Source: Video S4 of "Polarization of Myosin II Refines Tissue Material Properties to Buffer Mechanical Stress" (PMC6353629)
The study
The authors built a device that clamps a living, explanted third-instar Drosophila wing imaginal disc between two elastic PDMS sheets, so that the epithelium can be stretched or compressed while being imaged. They test how the tissue responds mechanically and what part actomyosin plays.

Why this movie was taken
It is one of the tissue-scale laser ablations used to estimate tension. The disc is "anchored": clamped in the device but not stretched. A pulsed two-photon laser (720 nm) makes a line cut about 10 cells long. E-cadherin::GFP (green) marks cell-cell junctions. Single channel, single panel, confocal imaging; the methods give about 0.63 s per scan. The printed clock runs from 0 to 18 s. Scale bar 5 µm.

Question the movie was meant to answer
How do the cut edges and the surrounding cells move, if at all, after a line cut in unstretched tissue, and how far and how fast?

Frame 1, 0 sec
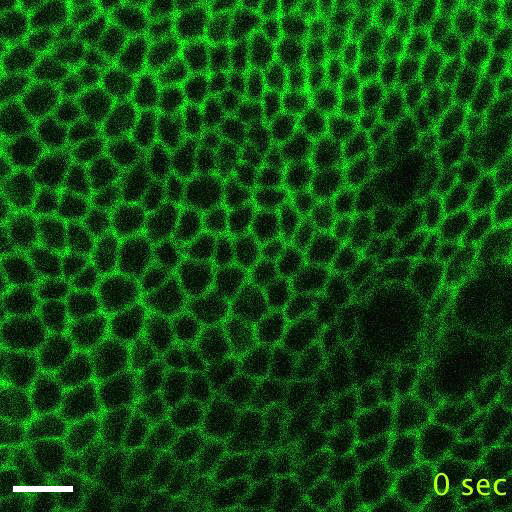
The wing disc proper is a single sheet of tall, tightly packed epithelial cells, joined near their apical ends by adherens junctions. E-cadherin::GFP marks these junctions, so each cell appears as an outlined apical profile around an unlabelled interior. E-cadherin links neighbours from outside and, through catenins, connects to cortical actomyosin inside. Myosin II pulling on this cortex is therefore transmitted from cell to cell, and the network can hold tension even when nothing stretches the disc from outside. A cut about ten cells long removes that load-bearing connection. If the tissue was under tension, the edges should spring apart: initial speed reflects tension relative to drag, and final opening reflects tension relative to stiffness. Because this disc is clamped but unstretched, the cut probes resting tension.

For now the sheet is intact: junctions are continuous, and no gap is visible. Most cells are about 2–3 µm across and polygonal, with no strong common elongation, though one flank holds narrower cells arranged in rows, which may reflect local stress or growth pattern. A few larger, rounder profiles, up to about 5 µm, are probably cells rounding for mitosis; the dimmest areas could instead be tissue curving out of focus.

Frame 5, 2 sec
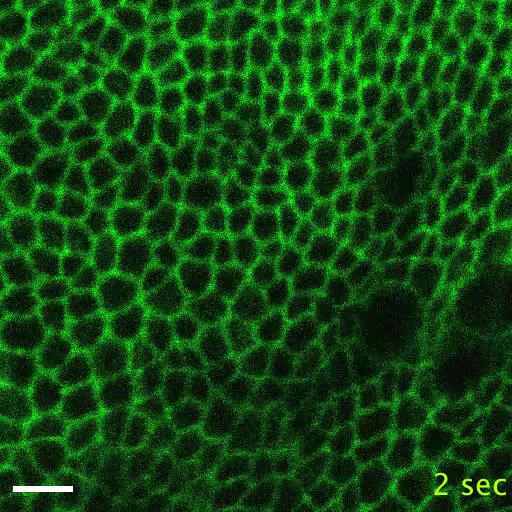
The epithelium is still in its resting, uncut state, holding its shape with no visible net movement over these two seconds. The same cells keep the same neighbours, and their E-cadherin-marked junctions stay continuous, with no gap or row of cells parting from a line. The small displacements vary from scan to scan without building in one direction, so they do not look like recoil. Some junctions in the dimmer, central-lower tissue lose definition, but without outward movement of the cells beside them this is more likely a slight focus change than damage.

This stability does not mean the tissue is slack: contractile cortices can pull strongly on one another while their forces balance at every junction. Neighbour exchange and cell growth in wing discs generally take minutes to hours, so a sudden, coherent retreat of cells within the next few scans would point to release of stored tension rather than ordinary remodelling.

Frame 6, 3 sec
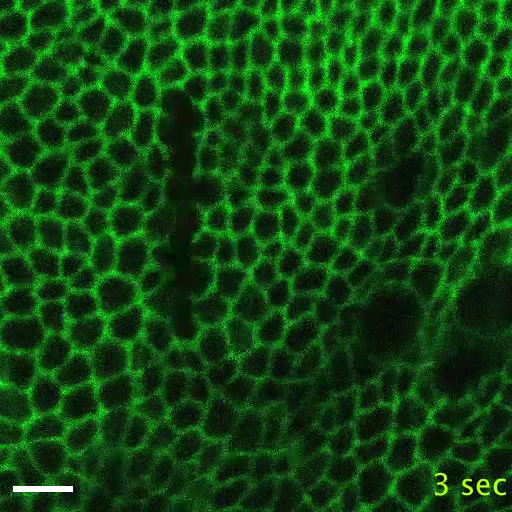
The laser has now broken the sheet's load path, and the sheet has already begun to spring apart. A straight line of junctions about 20 µm long, matching the planned ten-cell cut, has lost its E-cadherin::GFP, and junctions that crossed it now end abruptly at the wound edge. Several flanking profiles have lost a side, while cells just beyond both ends keep continuous outlines, so load can still pass around the tips.

Intact neighbours on the two sides of mid-cut have moved in opposite directions, parting by about 0.3 µm in this first scan after the cut, ten times the jitter of the uncut tissue. They have therefore separated at roughly 0.5 µm/s or faster, too fast for growth or neighbour exchange and as expected when contractile cortices lose the pull that balanced them. The dark strip is much wider than this, about 2.4 µm, and lies where cell profiles stood a second ago, so most of its width is destroyed or bleached junction rather than recoil. Loss of fluorescence alone would not prove that the cortex was severed; the opposite retreat of intact neighbours is the better evidence. Viscous drag should spread the rest of the retreat over the following seconds.

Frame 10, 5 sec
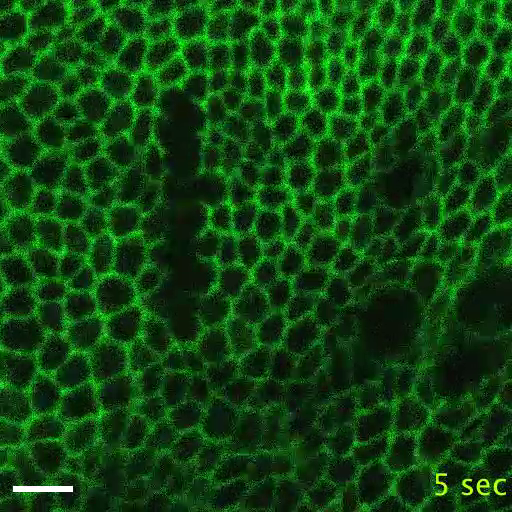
The epithelium is releasing resting tension: intact cells on both sides of the cut retreat in opposite directions, which a sideways drift of the whole disc would not produce. Neighbours flanking mid-cut are now about 0.8 µm further apart than before the cut, up from 0.3 µm two and a half seconds ago. Their parting slows from about 0.4 µm/s to about 0.1 µm/s but has not stopped. This fast-then-slowing course fits a viscoelastic sheet: severed actomyosin no longer balances the pull of the surrounding cells, and drag delays their retreat as elastic stress relaxes.

The parting is largest at mid-cut and tapers similarly toward both tips, as expected when intact cells there still carry load. The two sides also slide past each other along the cut by about 0.2 µm, so the released pull was probably not exactly perpendicular to it. The wound has widened to about 3.1 µm, with its length almost unchanged. Part of this widening is probably E-cadherin::GFP lost from damaged border junctions, so the dark gap overstates recoil. The movement fades over several cells from the wound, and neighbours there keep their contacts: this unstretched sheet held modest but real tension.

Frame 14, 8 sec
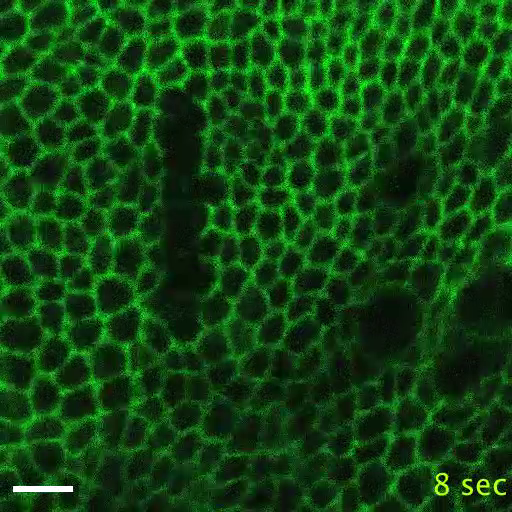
The epithelium is still giving way, but slowly: after the fast recoil it creeps open. Over these three seconds, intact neighbours flanking mid-cut part by a further 0.2 µm, from about 0.8 to 1.0 µm, at roughly 0.07 µm/s. The movement builds steadily in opposite directions on the two sides, while pairs of cells elsewhere in the sheet keep their spacing, so it is not drift. The wound widens to about 3.3 µm, its length hardly changes, and flanking cells keep their neighbours.

A single quick elastic release would have ended by now. Two processes seem to be at work: in the pupal fly wing, cut junctions likewise open with a fast step under 1 s and a slower one of about 20 s, which that study attributes to the severed cell itself and then to the surrounding cell network (PMC10843330). Here the slow phase probably reflects neighbouring cells and tissue beneath the apical plane yielding against drag; continued breakdown of damaged border cells could add to it.

The wound edge shows no inward movement or continuous bright E-cadherin::GFP border. Wing-disc wounds close at only about 0.7 µm² per minute (PMC12731943), so this says nothing about whether repair will fail.

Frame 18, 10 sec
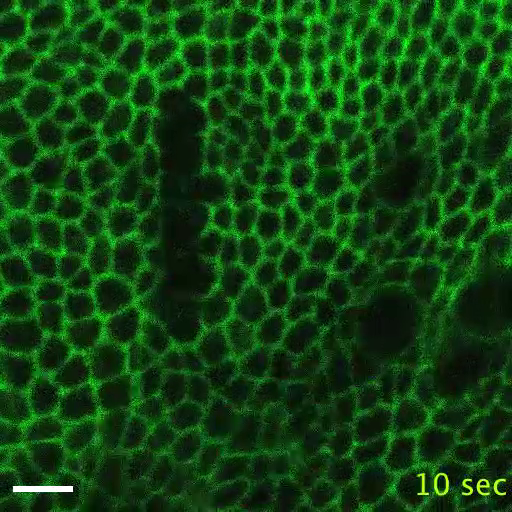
The epithelium keeps creeping open. Intact neighbours flanking mid-cut part by another 0.15 µm or so, to about 1.1 µm in total, at roughly 0.06 µm/s. The wound widens to about 3.5 µm, and the junctions around its tips stay continuous.

About seven seconds after the cut, the sheet therefore still carries unbalanced pull and has not reached a new force balance. The slow decline in speed suggests that elastic resistance is building up as the surrounding cells deform, with drag still setting the pace.

The cells show no delayed contraction toward the cut. Injured wing discs show a prompt local rise in calcium and often a slow calcium wave within the next half hour, and in the pupal notum calcium may coordinate contraction after wounding (PMC4980486). E-cadherin::GFP does not report calcium, so that signal could be present unseen. The strip's lack of fluorescence recovery is uninformative too, because junctional E-cadherin generally turns over across minutes.

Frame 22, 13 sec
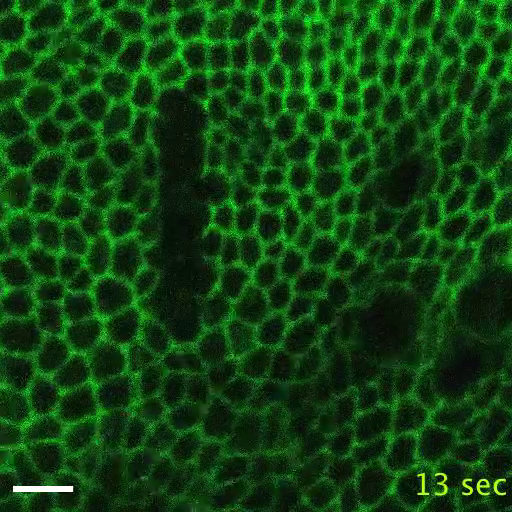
The epithelium is still yielding, ever more slowly. Intact neighbours flanking mid-cut part by a further 0.1 µm or so, reaching about 1.25 µm, at roughly 0.05 µm/s, and the wound widens to about 3.7 µm while staying about 21 µm long. The sheet is approaching balance but has not reached it ten seconds after the cut.

The tips matter mechanically: junctions there remain continuous, although load diverted around a cut should concentrate on them. Their survival while the flanks go on opening means that the wound grows wider by deformation of the surrounding cells rather than by tearing at its ends. Cadherin adhesion and the attached cortex can evidently bear that extra load, as expected if resting tension is modest. The small cells beside the cut move away with the rest of their flank and show no clear apical constriction.

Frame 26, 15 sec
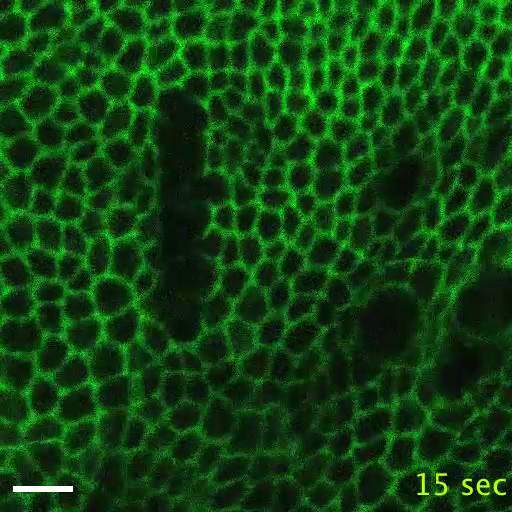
The epithelium's slow opening has nearly run down. Intact neighbours flanking mid-cut part by only about 0.05 µm more, to about 1.3 µm, near the limit of what can be resolved over one such interval. The wound is about 3.9 µm wide and still about 21 µm long.

The speed has fallen to some 0.02–0.03 µm/s, less than half that of a few seconds after the cut, while the cut still spans the same cells. A purely viscous sheet under steady pull would keep opening at a constant rate, so the decline points to elastic resistance taking over, probably from stretched neighbouring cortices and from uncut tissue below the apical plane. Continued junctional contact around both tips argues against slow tearing. No junction-like E-cadherin signal returns within the cut, so nothing here suggests that adhesion across it is being rebuilt.

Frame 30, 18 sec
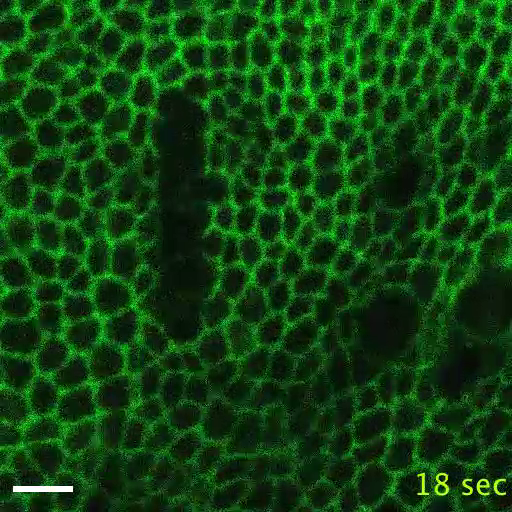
The epithelium ends the recording close to a new force balance but still opening very slightly. Intact neighbours flanking mid-cut have parted by about 1.4 µm in all, gaining less than 0.1 µm in these last three seconds, at about 0.03 µm/s. The wound is about 4 µm wide and 21 µm long, and junctions around its tips stay continuous.

Resting tension across this line was therefore released in two phases: a fast parting of roughly half a micron within the first second, then a decelerating creep that added nearly 1 µm over the next 14 seconds. Two relaxations, of about 0.4 s and 7–8 s, describe this course well and a single one does not, so the severed cells and the wider network probably respond at different speeds. The slow phase, not the initial jump, supplied most of the opening. The two sides have also slid about 0.35 µm along the cut, most of it early. Actomyosin is the likely source of the tension, but E-cadherin::GFP cannot show it. Drag and stiffness also shape recoil, so this single cut gives a relative baseline for comparison with stretched discs rather than an absolute tension.

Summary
The wing disc epithelium holds itself together through E-cadherin junctions coupled to contractile cortical actomyosin, so it can store tension at rest. From 0 to 2 s, its cells kept their neighbours and showed no net movement, as expected when the forces at each junction balance. By 3 s, the laser had erased E-cadherin::GFP along a line about 20 µm long, and intact neighbours on the two sides had already parted by about 0.3 µm. They reached about 0.8 µm by 5 s, then crept on ever more slowly, to about 1.0 µm at 8 s, 1.25 µm at 13 s and 1.4 µm at 18 s. The dark gap widened from about 2.4 to 4 µm; its initial width is mainly destroyed or bleached junction, not recoil. Movement was largest at mid-cut and faded over several cells from the wound. Junctions around both tips stayed continuous, so they probably carried the diverted load. This course fits a viscoelastic sheet with a fast and a slow relaxation, as also found in the pupal wing (PMC10843330). No closure or E-cadherin-rich wound border appeared.

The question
The movie answers most of it. After the cut, intact cells on both sides retreat in opposite directions, parting by roughly 0.5 µm within the first second and by about 1.4 µm at 18 s. Compare 0 and 3 s for the cut, 3 and 5 s for fast recoil, and 5, 8, 13 and 18 s for the creep. The speed falls from about 0.5 to 0.03 µm/s. The direction, the amount and the continuing creep are clear, because cell pairs elsewhere in the sheet keep their spacing. The initial speed is a lower estimate, since the first scan already catches movement in progress. The final opening is not reached, though extrapolation puts it near 1.5 µm. In the companion movie, whose cells are drawn out across the cut line, the gap reaches about 9 µm in the same time, as expected for stretched tissue. Resting tension here seems modest, but one cut cannot give its absolute value, and one pair of movies cannot establish the effect of stretch.

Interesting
A patch of unusually small apical profiles lies beside the cut and is present before it. These cells could be recently divided, apically constricted or leaving the sheet; I am fairly sure of the patch but unsure of its cause. Longer imaging in depth, with membrane, myosin and caspase reporters, would separate these.

Large rounded profiles up to about 5 µm, the largest of them dim, are probably mitotic cells, with moderate confidence: wing-disc cells lower their junctional E-cadherin as they round up for mitosis (PMC7132200). Tissue curvature could mimic them. Mitotic rounding could locally alter tension. A histone marker would identify them, and cuts placed near and far from them would test the effect.

The two sides of the wound slide past each other along the cut by about 0.35 µm while parting. I am fairly sure of the sliding, less of its cause: the main resting pull may run obliquely to the cut, or the flanks may differ in stiffness. Cuts at several angles, or a circular cut whose final shape shows the axis of tension, would test it.

